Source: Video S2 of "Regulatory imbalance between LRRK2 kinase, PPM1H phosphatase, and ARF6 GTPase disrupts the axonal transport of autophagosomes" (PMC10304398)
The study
The authors live-image autophagosomes in axons of human iPSC-derived neurons and mouse cortical neurons, with altered activity of the Parkinson's-linked kinase LRRK2, the opposing phosphatase PPM1H, or ARF6.

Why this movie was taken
To view the expressed phosphatase together with autophagosomes in a living axon. The cell is most likely a primary cortical neuron from an Lrrk2-p.G2019S (hyperactive kinase) knock-in mouse, transfected on day 6 and imaged on day 7 in the mid-axon by spinning disk confocal at 37°C; a human neuron is not ruled out. Three stacked strips show the same axon: top, GFP-PPM1H WT (active phosphatase; grey); middle, mScarlet-LC3 (autophagosome marker; grey); bottom, merge (PPM1H green, LC3 magenta). Coloured arrowheads were added by the authors. The printed clock (min:s) runs 00:00 to 04:51, about 1.25 s per frame if evenly spaced. Scale bar 5 µm. Which end faces the soma is not labelled.

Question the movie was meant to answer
Where is GFP-PPM1H along the axon over time, and how does its position and movement relate to LC3-labelled vesicles?

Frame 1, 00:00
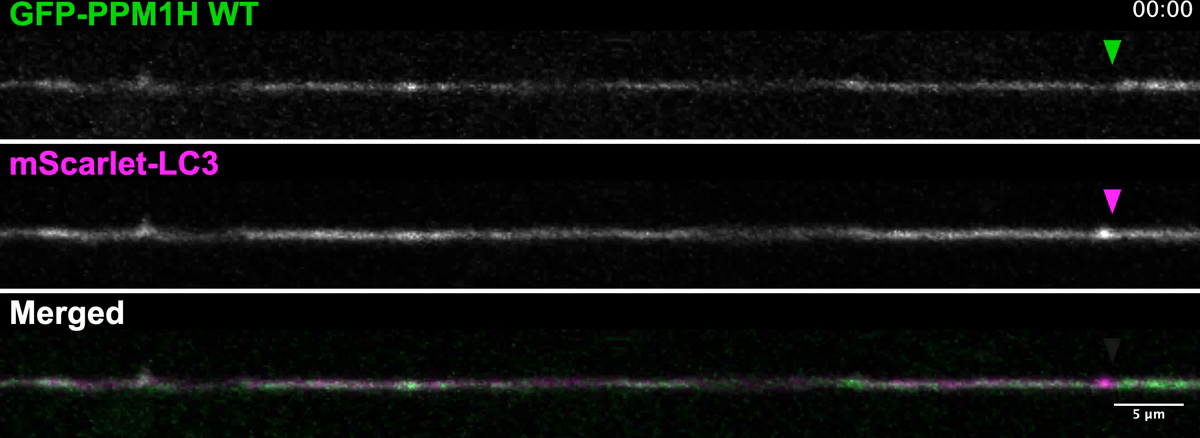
This axon is a long export route for autophagosomes, which in neurons generally form near the axon tip, enclose worn proteins and organelles, and ride microtubules to the soma while fusing with lysosomes. Dynein drives the trip and kinesin is normally restrained. From related work, hyperactive LRRK2 phosphorylates Rab GTPases, which recruit the adaptor JIP4 to autophagosomes; excess kinesin activity then sets up a tug-of-war, and vesicles pause and reverse. PPM1H removes phosphate from those Rabs, so the experiment asks where this phosphatase sits in the axon and whether it travels with autophagosomes.

At the start, one autophagosome stands out, a compact LC3 spot near one end of the segment, under the authors' arrowhead. Elsewhere LC3 is mostly continuous along the shaft, as expected for unlipidated, cytosolic protein. PPM1H also fills the shaft, but patchily, with a few brighter spots. It shows no clear peak on the LC3 spot; it is stronger just beyond it, so the vesicle appears LC3-dominated in the merge. A small side protrusion toward the other end contains both proteins, probably as shared cytoplasm. One frame cannot show whether the autophagosome is moving, or whether weak PPM1H on it is hidden by the diffuse pool.

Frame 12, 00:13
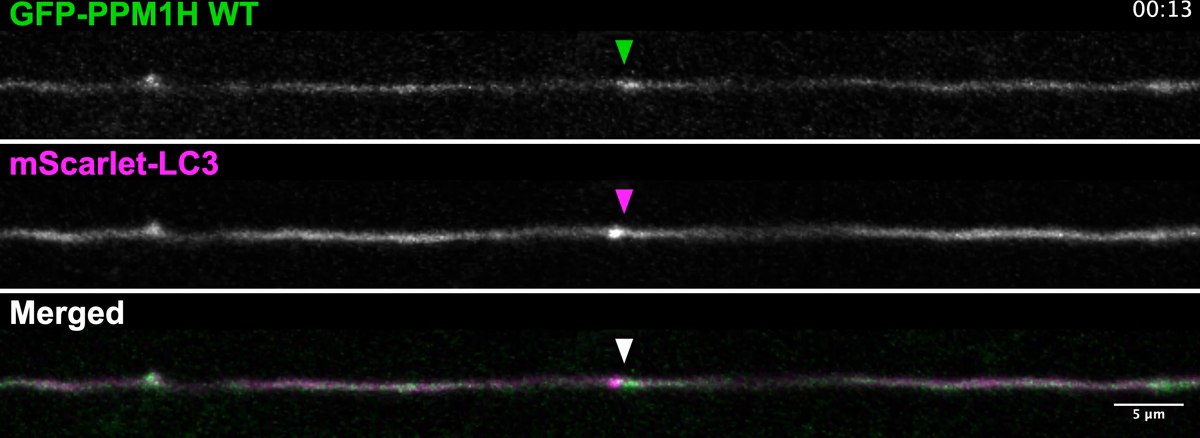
The autophagosome is in a sustained run along the axon, covering about 35 µm toward the side protrusion with no pause or reversal. Its speed is roughly 2.5–3 µm/s for most of the interval, fast for an autophagosome, then it appears to slow in the last two seconds. One motor type is probably dominating, most likely dynein if this direction leads to the soma. That is what active PPM1H should favour by keeping Rabs dephosphorylated and JIP4 off the vesicle, but a single run cannot prove it.

A PPM1H patch travels with the LC3 spot, usually trailing by 1–2 µm. The gap narrows as the vesicle slows, as expected if the channels were captured in sequence, so PPM1H probably rides on the autophagosome itself; a separate trailing carrier is possible. The opening note's lack of overlap is therefore weak evidence against association. The protrusion and remaining diffuse protein stay put.

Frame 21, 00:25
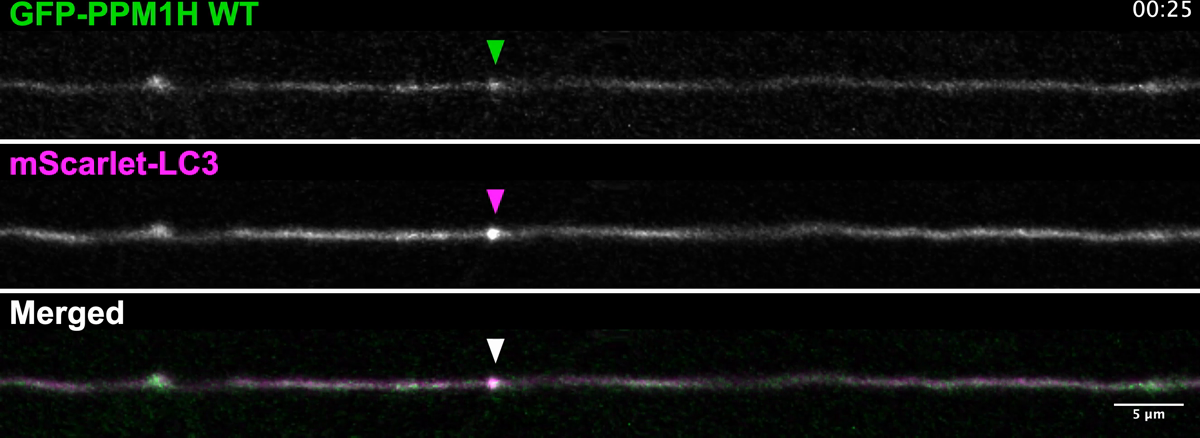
The autophagosome's run winds down into a stop. It advances only about 9 µm toward the side protrusion in these 12 s. After slowing to roughly 0.5 µm/s, it recovers to about 1.2–1.4 µm/s, then nearly halts for the last 2–3 s, never reversing. The dynein-type drive has probably weakened, through motors detaching, an obstacle such as another organelle, or opposing kinesin; the images cannot separate these, and so brief a pause need not mean a tug-of-war.

The halt helps locate PPM1H. While the vesicle moves quickly, PPM1H trails by about 1 µm; once it stops, the two signals coincide in one spot. That strengthens the idea that the offset came from sequential capture and that the phosphatase rides on the autophagosome or its attached membranes, well placed to act on Rabs there. Its presence evidently does not prevent pausing. LC3 dims mid-run and brightens at rest, more likely from focus or motion blur than from LC3 leaving and returning.

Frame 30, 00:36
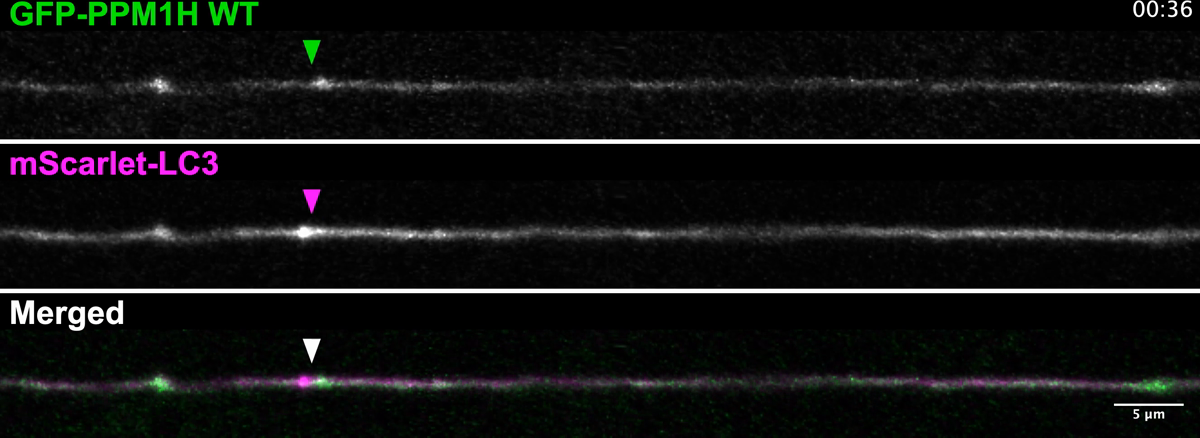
The autophagosome restarts its run in the same direction, so the halt was a brief pause that ended without a reversal between frames. It picks up from about 0.7 µm/s to 1.3–2 µm/s, then moves in bursts: a jump near 3 µm/s to 00:33, a stop of about a second until 00:35, and a further advance. It covers about 13–14 µm and ends some 10 µm short of the side protrusion. Such repeated recovery suggests the same motor type regains control each time, probably dynein reattaching or opposing kinesin letting go.

PPM1H separates from LC3 again as the vesicle moves, mostly trailing by 0.6–1.5 µm. That gap corresponds to a delay of roughly 0.6–0.8 s at these speeds, broadly as sequential capture would give. One moment fits poorly: during the stop near 00:35, PPM1H lies slightly ahead of LC3, then behind it again. A momentary backward step between the two exposures, a stationary PPM1H patch or a separate, loosely linked carrier could explain this, so PPM1H riding on the autophagosome remains likely but unproven.

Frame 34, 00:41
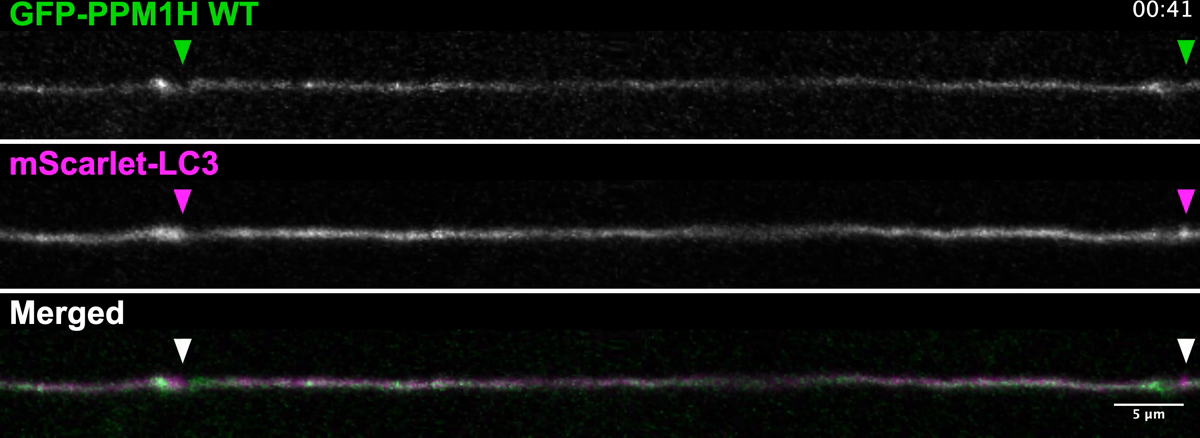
The autophagosome accelerates strongly and reaches the base of the side protrusion, so the motors that restarted it are now driving it hard again. It covers about 9 µm in the same direction without pausing, rising from roughly 1 to nearly 3 µm/s, close to its initial speed. Recovery to full pace argues against lasting damage to its transport machinery and suggests that the earlier halt was a passing local event, though that cause remains a guess.

PPM1H keeps pace throughout, trailing LC3 by about 0.6–1 µm and then perhaps 1.5 µm at the end. It clearly travels with the vesicle, and the gap widening with speed again fits sequential capture better than a fixed separate carrier. At the protrusion LC3 becomes a faint smear, probably from rapid motion or defocus against the local pool, not evidence of LC3 loss or fusion.

A second, smaller LC3 vesicle appears at the end where the first began. It has no distinct PPM1H peak yet; the nearby PPM1H patch was already there.

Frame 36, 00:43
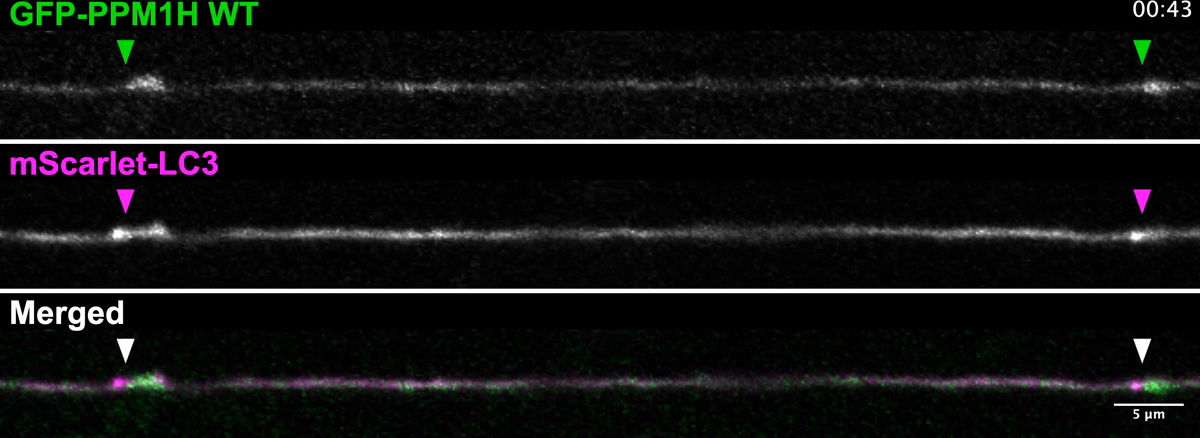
The first autophagosome runs past the side protrusion without stopping, and a second one is now under way in the same direction, so this axon is moving autophagosomes mostly one way, as dynein-driven export would if the soma lies ahead. The first covers about 4 µm in roughly 2.5 s, somewhat slower than its recent peak, and emerges beyond the protrusion as a compact LC3 spot again, leaving the protrusion's own LC3 behind. That confirms its earlier fading was not LC3 loss.

PPM1H now reaches from the protrusion to just behind this vesicle. The stretch beyond the protrusion is new and probably travelled with it; the rest is likely the resident pool.

The second vesicle moves at about 1.5 µm/s. It approaches a PPM1H patch, overlaps it, then pulls ahead while the patch barely shifts. That overlap looks like passing rather than carriage, though a little PPM1H trailing the vesicle could be hidden within the patch.

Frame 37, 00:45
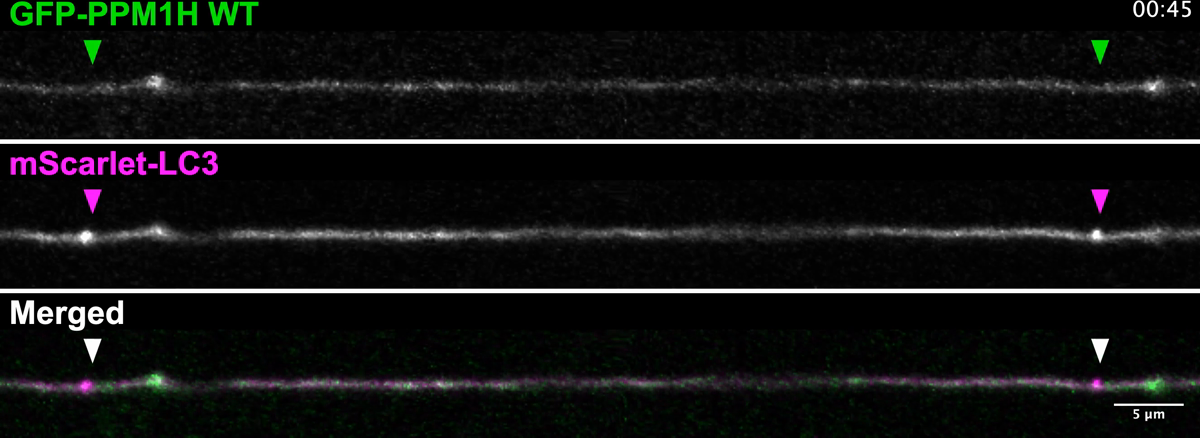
Both autophagosomes keep running in the same direction, the first by about 2.4 µm and the second by nearly 3 µm, at roughly 2 µm/s given the coarse clock. Two separate vesicles moving alike suggests that one motor type, probably dynein, is dominating on each of them, not that one vesicle is unusual.

The second vesicle now separates resident PPM1H from any travelling signal. Its neighbouring PPM1H patch stays where it was while LC3 moves to about 4 µm away, too far to be a capture delay. That patch is therefore resident, perhaps in a slight swelling or on a stationary organelle. Closer to the vesicle PPM1H rises only faintly above the shaft level, about 1 µm behind LC3, so a small amount riding with it is neither shown nor excluded.

Behind the first vesicle, the extended PPM1H signal has broken up: most is again a compact spot at the side protrusion, and only a faint haze trails LC3 by about 1–2 µm. PPM1H may still be travelling with it, but blur and the diffuse pool make this weaker support than the earlier stretches.

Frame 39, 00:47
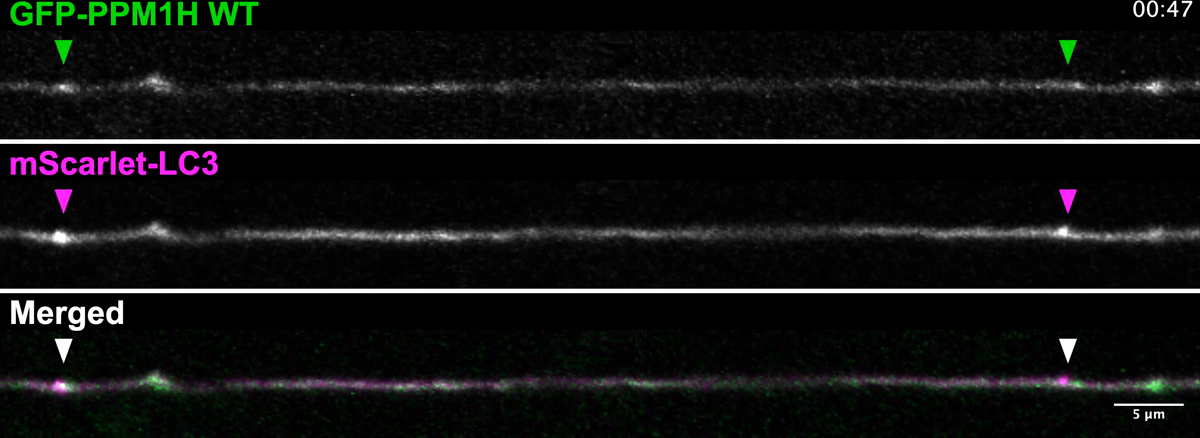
The two autophagosomes still head the same way but change speed independently, so each is governed by its own motors or local obstacles rather than by an axon-wide signal. The first slows from about 0.9 to 0.6 µm/s, while the second almost stalls, moving about 0.4 µm, and then jumps roughly 2 µm. Neither reverses, so a momentary loss of motor grip or a small obstacle is probably enough to explain the hesitation.

As the first vesicle slows, PPM1H gathers into a compact spot that nearly coincides with LC3, its lag shrinking from about 0.7 to 0.3 µm. This repeats the earlier convergence and strengthens the case that the phosphatase rides on this autophagosome.

The second vesicle now has a short PPM1H streak about 1 µm behind it, well clear of the resident patch, which stays put. This is the first distinct sign that it too may carry PPM1H, although one faint streak could still be shaft unevenness.

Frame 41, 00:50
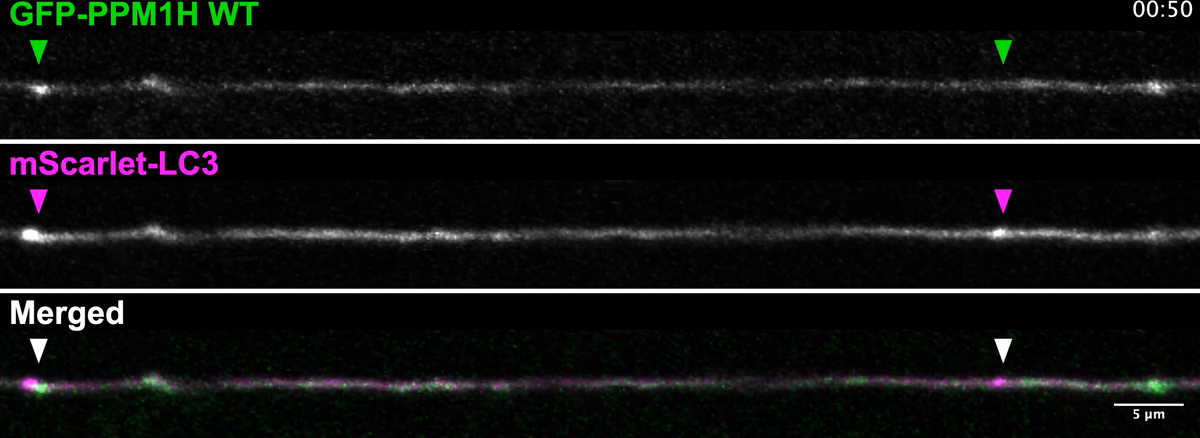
The two autophagosomes keep travelling the same way but at increasingly different speeds, so local motor engagement still seems to set each vesicle's pace. The first recovers to a steady 0.8–0.9 µm/s and nears the end of the imaged segment. The second accelerates from about 1.2 to 2.5 µm/s, leaving its brief hesitation behind without reversing, probably because dynein has regained full grip.

On the first vesicle, PPM1H is again a compact spot 0.7–0.9 µm behind LC3. It has moved about 2 µm with the vesicle, so it is not a fixed patch, and the renewed gap on speeding up is again what sequential capture of a shared carrier would give.

The second vesicle's PPM1H streak advances partway with it, then spreads into a faint haze 1–3 µm behind during the fastest step. Capture delay and motion blur could produce that, but so could uneven shaft protein, so carriage here remains uncertain. The resident PPM1H patch still does not move.

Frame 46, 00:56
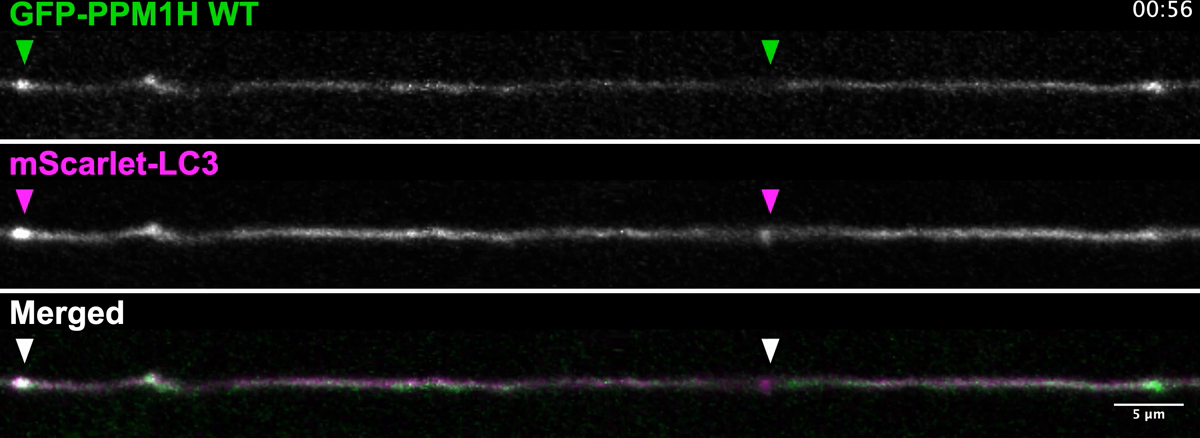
The two autophagosomes now behave in opposite ways: the first has practically stopped near the far end of the segment, shifting only about 0.6 µm in 6 s, while the second races some 17 µm toward it. The second dips from about 2.7 to 2 µm/s, then speeds up to perhaps 4 µm/s without reversing. Such independence on one axon again points to control by motors or obstacles at each vesicle, probably dynein fully engaged on the second and opposed, blocked or detached on the first.

The first vesicle's halt repeats the key test: within about a second of its stopping, PPM1H closes its 0.7 µm lag and then stays on LC3, strongly suggesting that both sit on one organelle, though pausing still occurs with PPM1H there.

Behind the second vesicle, a PPM1H spot appears about 1.8 µm back near 00:55, a plausible capture lag, but it fades into haze by 00:56 as LC3 also dims, probably through blur or defocus. Carriage there is more likely than before, not established.

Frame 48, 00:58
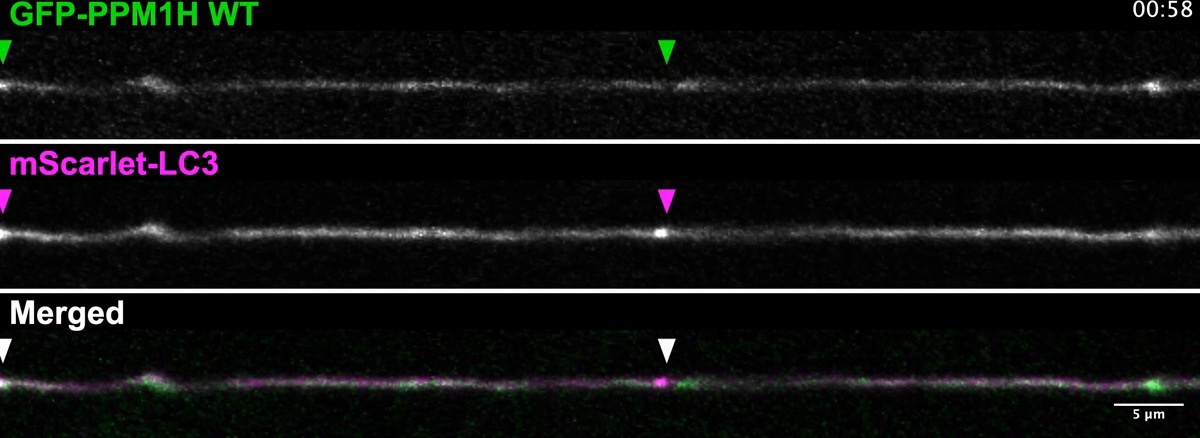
The first autophagosome ends its pause and leaves the imaged segment in its original direction, while the second keeps running hard, so opposing or detached motors held the first only briefly. The first restarts at about 0.7 µm/s, and PPM1H drops about 0.6 µm behind LC3 again, having overlapped it at rest. One probably dynein-type drive has regained control, without a visible reversal.

The second vesicle covers nearly 8 µm at a steady 3 µm/s or so. A PPM1H streak follows it, 1.6–1.9 µm behind, and itself advances about 3.6 µm between the last two time points. Fixed shaft unevenness could not do that. The gap equals a delay of roughly 0.5–0.6 s, near that inferred for the first vesicle, so carriage of PPM1H here is now likely, though a closely following separate carrier is not excluded. LC3 returns as a sharp, bright spot, supporting blur or defocus rather than LC3 loss as the cause of its dimming.

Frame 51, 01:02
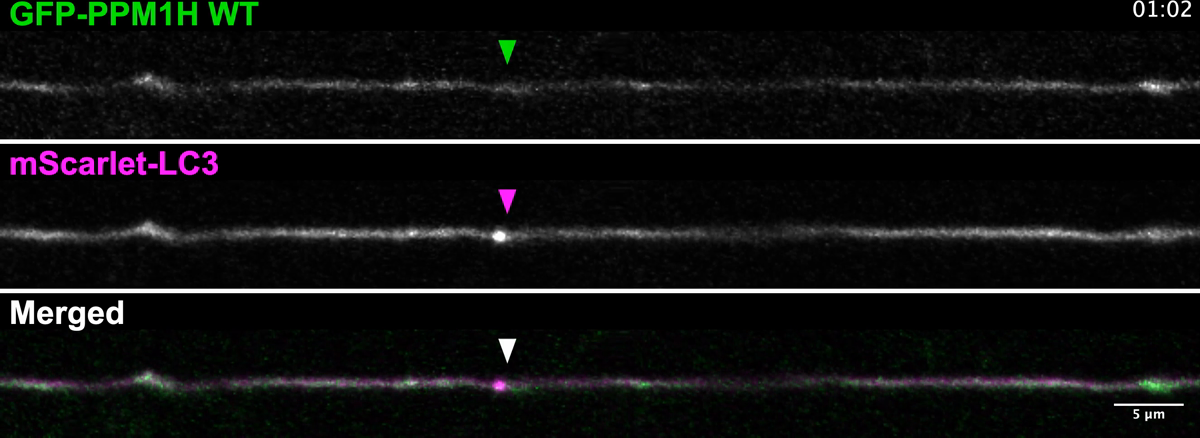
The second autophagosome stays in a fast, one-way run, covering about 11–12 µm at a nearly constant 3 µm/s without pausing. Such even progress suggests that its motors, probably dynein, are pulling with little opposition. LC3 fades once and then returns as a bright, compact spot, again more consistent with blur or defocus than with LC3 leaving the vesicle.

PPM1H follows about 2 µm behind and advances roughly 3.5 µm in each of the first two steps, matching LC3, which further supports carriage. The evidence is not clean, though: a PPM1H-rich spot remains in the shaft after the vesicle passes, where LC3 is also slightly elevated. It is probably a small swelling, and it would have added to the trailing signal. By 01:02 only a faint PPM1H haze lies just over 1 µm behind.

The first autophagosome's LC3 is now out of view; a PPM1H signal lingers briefly at that end before fading, consistent with its earlier trailing position.

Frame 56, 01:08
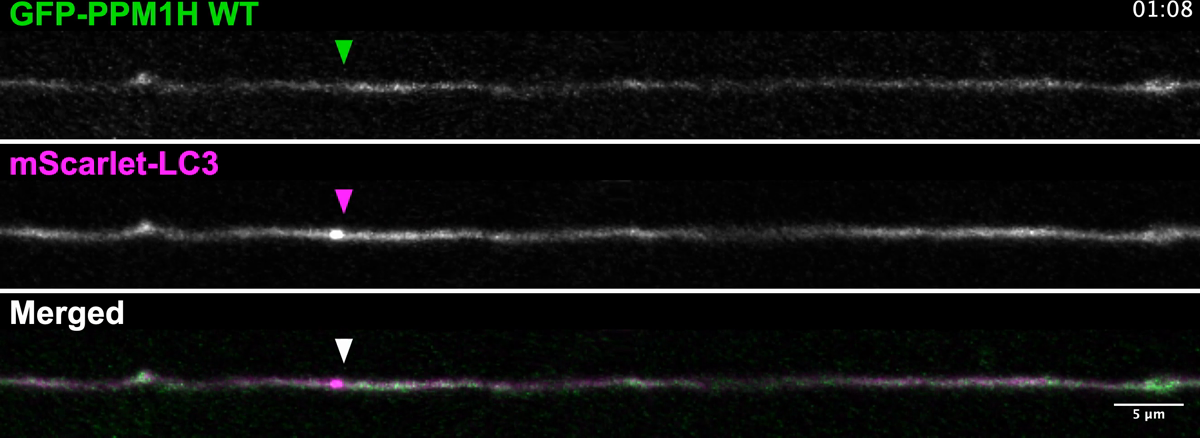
The second autophagosome briefly lost speed and then recovered without reversing. It crept only about 0.6 µm between 01:02 and 01:03, ran at roughly 2 µm/s for the next few seconds, and reached about 3 µm/s by 01:08, some 14 µm short of the side protrusion. This recovery suggests that one motor type, probably dynein, regained its grip. The slowdown lies within about 0.5 µm of the place where the first autophagosome halted near 00:25, and both proteins are slightly raised in the shaft there. A small swelling or stationary organelle at this spot may therefore be obstructing traffic, although two events cannot exclude coincidence.

The slowdown gives a second vesicle a test like the first one's halts. PPM1H becomes a compact spot only about 0.5 µm behind LC3, compared with about 2 µm during the fast run. Local PPM1H at the possible swelling could contribute, but PPM1H then follows the vesicle onward, trailing by roughly 1–1.5 µm at 01:06–01:07 and about 2 µm behind, as a longer streak, at the fast speed of 01:08. A gap that shrinks and grows with speed makes carriage likely on this vesicle too.

